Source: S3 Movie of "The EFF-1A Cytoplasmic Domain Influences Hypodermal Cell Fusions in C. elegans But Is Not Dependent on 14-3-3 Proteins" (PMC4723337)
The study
The authors work on cell-cell fusion in the hypodermis (epidermis) of the nematode C. elegans. EFF-1 is a membrane protein that fuses neighbouring cells. Its cytoplasmic tail carries two predicted binding motifs for 14-3-3 adaptor proteins, which need phosphorylated serines. The authors test whether the tail, these motifs and the 14-3-3 proteins matter for where EFF-1 goes and for fusion.

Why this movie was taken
It shows the dorsal surface of a living transgenic embryo (strain FC254, unc-119 background, no eff-1 mutation listed) expressing EFF-1(S632/634/654A)::GFP, in which three serines in the motifs are changed to alanine so they cannot be phosphorylated. The grey-white signal is GFP on the mutant EFF-1. Single panel, widefield fluorescence; maximum projection of one-micron-spaced sections (five for dorsal views), every 2.5 min; the printed clock runs from 0 to 35 min. Scale bar 10 µm. An arrow marks a contact between hypodermal cells programmed to fuse. The embryo's anterior-posterior orientation is not stated for this movie.

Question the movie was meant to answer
Where is the mutant EFF-1::GFP found in the dorsal hypodermal cells, and does its distribution change over time?

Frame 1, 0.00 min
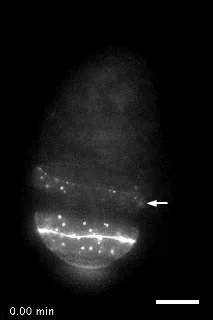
The dorsal hypodermis of this embryo is a row of epidermal cells lying crosswise over the back, each meeting its neighbours along a long transverse contact. In normal development many of these cells fuse into a syncytium. EFF-1 drives this when it sits in both apposed membranes, and other work shows that endocytosis keeps much of it in internal vesicles, limiting its time at the surface. The experiment asks whether EFF-1 still reaches the right contacts when three tail serines cannot be phosphorylated, which should prevent 14-3-3 binding at those motifs. Because no eff-1 mutation is listed, native EFF-1 is probably present too, so any fusion could not be credited to the mutant protein alone.

At the start, the mutant protein already reaches cell contacts, but unequally. It is concentrated along the whole contact near one embryo pole, about 20 µm long, while the arrowed contact carries only a faint, beaded line. The cells flanking the strong contact also hold bright puncta, probably transport or endocytic vesicles, plus a diffuse signal that may be ER or surface protein. Most of the remaining epidermis is nearly dark, so expression is probably later or weaker there. Without a separate membrane or junction marker, the frame cannot show whether either cell pair has fused.

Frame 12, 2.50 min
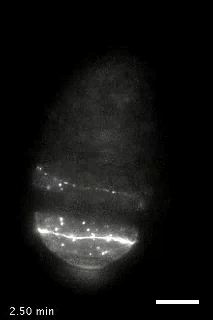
The mutant EFF-1 stays concentrated at the strong contact while the puncta around it turn over or move, so a junctional pool persists alongside a mobile internal one. The contact keeps its full length, although its signal is too strong for small gains or losses to show. Its thick ends stay in place, while smaller patches between them shift, which would fit vesicles docking there or leaving. In the cell nearer the pole most puncta have changed position or gone. In its neighbour several remain within about a micron of where they were, while a bright doublet has faded. At 2.5 min between frames individual vesicles cannot be followed reliably, and some may simply have left the imaged depth, so direction of traffic, secretory or endocytic, stays open.

At the contact arrowed earlier, the beads now join into a slightly more continuous line in the middle. This may be early accumulation of EFF-1, but the change is small and needs later frames to confirm it.

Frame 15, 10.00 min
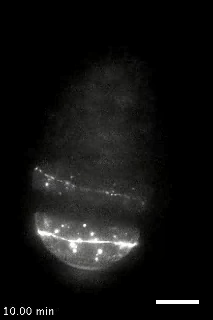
In the cell nearer the pole, part of the internal pool of mutant EFF-1 gathers into larger, brighter compartments. Two bodies lie about 1.5 and 2 µm from the strong contact at 5 min. Both are large by 7.5 min and stay nearly in place through 10 min, while smaller puncta around them come and go. By 10 min one has become a cluster reaching the junction. Such slow bodies are probably endosomes that grow by fusing together or collecting vesicles; simple clustering below the resolution would look the same. In the neighbouring cell, one punctum has held its position since 2.5 min, so not all of the pool is highly mobile.

The strong contact stays joined along its length, with one thin, beaded stretch toward one end at 5 and 7.5 min, so retention there survives the loss of these serines, with no visible opening.

The arrowed contact gains mutant EFF-1 slowly: its mean signal rises by roughly a fifth to a third between 2.5 and 10 min. Most of the gain lies in the two beaded stretches that were already brightest, while the middle between them stays weak. This fits gradual delivery to, or retention at, existing junctional sites.

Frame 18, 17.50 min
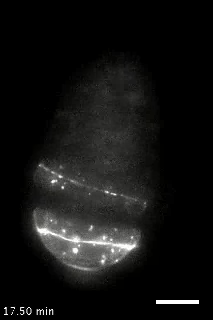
The arrowed contact is gaining a more continuous line of mutant EFF-1. Its weak middle fills in by 15 min, and by 17.5 min a thin, straighter line joins the beads, although short segments stay brightest. The junction now carries about twice the signal it had at 0 min over nearly the same length, while signal in the rest of the embryo has not risen, so EFF-1 is accumulating there. Puncta beside one end, mostly in the cell facing the strong contact, keep changing, and a few also lie in the partner cell. This fits protein being delivered to the junction while some is internalised. A small focus change could sharpen the line, and the direction of traffic is unknown.

At the strong contact, mutant EFF-1 stays in an unbroken line, so neither junction shows an opening. Its internal pool does not simply coarsen: in the polar cell, the cluster near the junction breaks into separate spots by 12.5 min, and a large body sits about 2 µm from the junction at 15 and 17.5 min. The other large body is gone from its place by 15 min, when a body over 1 µm wide presses against the junction near its thick end; by 17.5 min only a smaller punctum remains beside it. This may be one endosome docking and delivering part of its load, though break-up would look similar.

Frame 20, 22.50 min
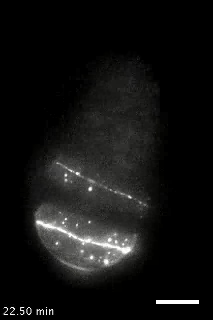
The embryo rolls under the objective over this interval, which separates the junctional pool of mutant EFF-1 from the vesicular one. At the arrowed contact, the beads and a diffuse middle patch shift together by about 4 µm, keeping roughly their spacing, while the contact's far end stays near the embryo's edge. Its apparent shortening is therefore mostly rotation, probably slow turning of the embryo, not junction contraction or fusion. The line persists despite the roll, with its total signal little changed, so its earlier filling-in is less likely to be a focus effect, and EFF-1 probably sits in fairly stable junctional domains.

One bright body, probably an endosome, lies about 1.7 µm from this contact at 20 min, beside the diffuse patch. It may have slid there from about 2 µm back along the contact, or be a different body from the one seen at 17.5 min. From 20 to 22.5 min it travels with the patch and keeps its distance, so it is probably held near the junction rather than moving along it. In the polar cell, the large body nears the strong contact and elongates at 20 min, then is replaced by smaller spots by 22.5 min, suggesting fission or partial delivery to the membrane. The strong contact itself stays unbroken.

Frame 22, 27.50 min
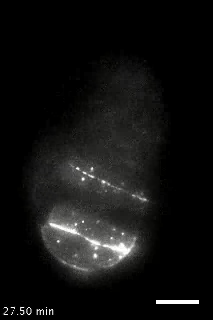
The mutant EFF-1 is becoming less evenly spread along the strong junction, while the arrowed junction keeps its protein and loses one neighbouring vesicle. At the strong contact, a narrow neck at 25 min becomes two by 27.5 min, separating thick stretches, but the line still runs end to end, so this is redistribution rather than a clear fusion opening. The thickest end, near the embryo's edge, has a punctum from the neighbouring cell against it, possibly arriving membrane cargo. Both contacts appear about 3 µm shorter, so the embryo is probably still rolling, and tilt may contribute to the thickening.

Beside the arrowed contact, the body opposite the diffuse patch elongates at 25 min and is gone by 27.5 min, when a bright bead replaces that patch. Docking at the junction would explain this, but so would break-up, since faint specks remain nearby. A second bright body in the same cell, nearer the other end, persists. Across the junction, a faint pair gives way to one bright punctum, so the partner cell still holds EFF-1 vesicles too. The beads sharpen and a weaker stretch about 2 µm long opens toward the far end, while the total signal along the contact is little changed, so protein is probably being rearranged within the junction rather than lost.

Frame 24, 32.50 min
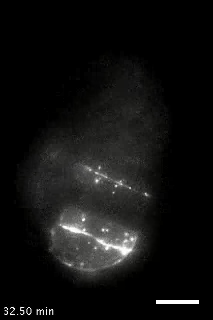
The mutant EFF-1 keeps moving between junction and vesicles, with the clearest change at the arrowed contact. Its beads are sharpest at 30 min, when the line is strongest per unit length. By 32.5 min it dims into a thinner line, losing about 30% of its summed signal while shortening only slightly, and the far-end segments shrink to one bead. Two small puncta lie within about 2.5 µm of the middle, but they are already there at 30 min, before the line dims, so they do not show that protein is leaving. The bright body nearer the other end, in the cell facing the strong contact, persists. Internalisation from the junction could explain the dimming, although the embryo is still rolling slightly and tilt or focus could also reduce the signal.

At the strong contact, the polar cell's large body is gone by 30 min, while a punctum about 1 µm from the junction keeps its place beside the line from 27.5 to 32.5 min, so some vesicles probably stay docked rather than fusing at once. In the neighbouring cell, a doublet also keeps its place relative to the contact and puncta gather beside the thick end. The contact stays unbroken, so its necks have not progressed to a visible opening.

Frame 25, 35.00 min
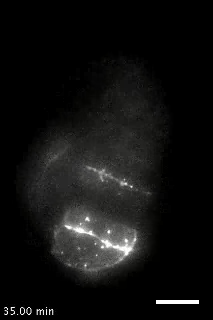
The mutant EFF-1 is rearranged at the arrowed junction without a clear net gain or loss over this step. The bright body and small puncta in the cell facing the strong contact are mostly gone. In their place, a streak about 2 µm long joins the junction and a bead cluster further along brightens, while the far-end bead fades to a thin line. The streak may be an endosome drawn into a tubule or merging with the membrane, but movement between sections could also smear a punctum. Because the line's summed signal hardly changes, any delivery from these vesicles is roughly balanced by loss elsewhere along the contact or by rolling.

At the strong contact, the punctum docked on the polar side gives way to a thick junctional cluster with a separate spot beside it, consistent with partial delivery. In the neighbouring cell, the doublet is replaced by one body, probably by merging, and fewer puncta remain at the thick end. A faint border also becomes clearer on the embryo's flank, through late expression or continued rolling.

Over 35 min, EFF-1 lacking these serines occupies both junctions and exchanging vesicles and builds up at the arrowed one, with no visible opening; whether wild-type EFF-1 differs cannot be judged here.

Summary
EFF-1 fuses neighbouring hypodermal cells when it is present in both apposed membranes, so its traffic between junction and vesicles matters. In this embryo, EFF-1 lacking three tail serines occupies two transverse dorsal contacts and puncta in nearby cells. At 0 min it forms a strong line at the contact near one pole and a faint, beaded line at the arrowed contact. The main change is at the arrowed contact: its signal about doubles by 17.5 min, before the embryo rolls appreciably, and its weak middle fills in. Its summed signal then stays roughly level to 30 min, falls by about 30% at 32.5 min, and at 35 min lies in bright clusters with a short side branch while one end fades. Near the strong contact, some puncta grow into larger bodies by 10 min, probably endosomes, which then dock, divide, move or vanish. The strong line develops narrow necks from 25 min but stays joined. The arrowed contact appears progressively shorter from about 20 min and the strong one from about 25 min, probably mainly because the embryo rolls. No fusion opening is visible, though without a membrane or cytoplasmic marker fusion cannot be scored.

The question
Partly answered. The mutant EFF-1 is clearly found at two contacts between dorsal hypodermal cells, in internal puncta, and as a diffuse signal in the cells beside the strong contact (0 and 10 min). So phosphorylation of these serines is not needed for the protein to reach contacts, unless native EFF-1, probably present, helps it. The distribution does change: puncta turn over throughout, and the arrowed contact gains protein and becomes more continuous (0 versus 17.5 min), then clustered (27.5 and 35 min). The early gain is not explained by rolling, and the surrounding tissue does not brighten; the later dimming could be loss, tilt or focus. Change at the strong contact cannot be judged because much of it is saturated. The study's ventral movie of the same mutant also shows a contact line that strengthens and persists for 35 min. Wild-type EFF-1::GFP at its native level is instead mainly in vesicles and may reach fusion sites only transiently (PMC5612239). Persistence here could reflect the mutation or simply transgene expression, and without wild-type EFF-1 alongside, the movie cannot show whether the mutation alters localisation or fusion.

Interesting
1. The cell on the non-polar side of the strong contact has diffuse EFF-1, but its opposite border, facing a dark region, shows no bright line. EFF-1 may be retained only where both partners express it. Moderate confidence in the pattern, low in the cause. Test with a junction marker and mosaic expression.

2. The polar cell's outer edge on one side becomes a distinct bright line at 27.5 and 35 min. EFF-1 may be spreading to other borders, or rolling may bring that membrane edge-on. Low confidence. Test with a junction marker and confocal stacks, comparing wild-type EFF-1.

3. Large bodies near both contacts press against the junction, elongate or disappear, sometimes as a nearby junctional cluster brightens (15 to 17.5 min; 25 to 27.5 min; 35 min). This could be local exchange between endosomes and junction. Moderate confidence in the association, which rests on few events, and low in direction. Test with RAB-5 and RAB-11 markers, faster imaging and photoconversion of junctional EFF-1.

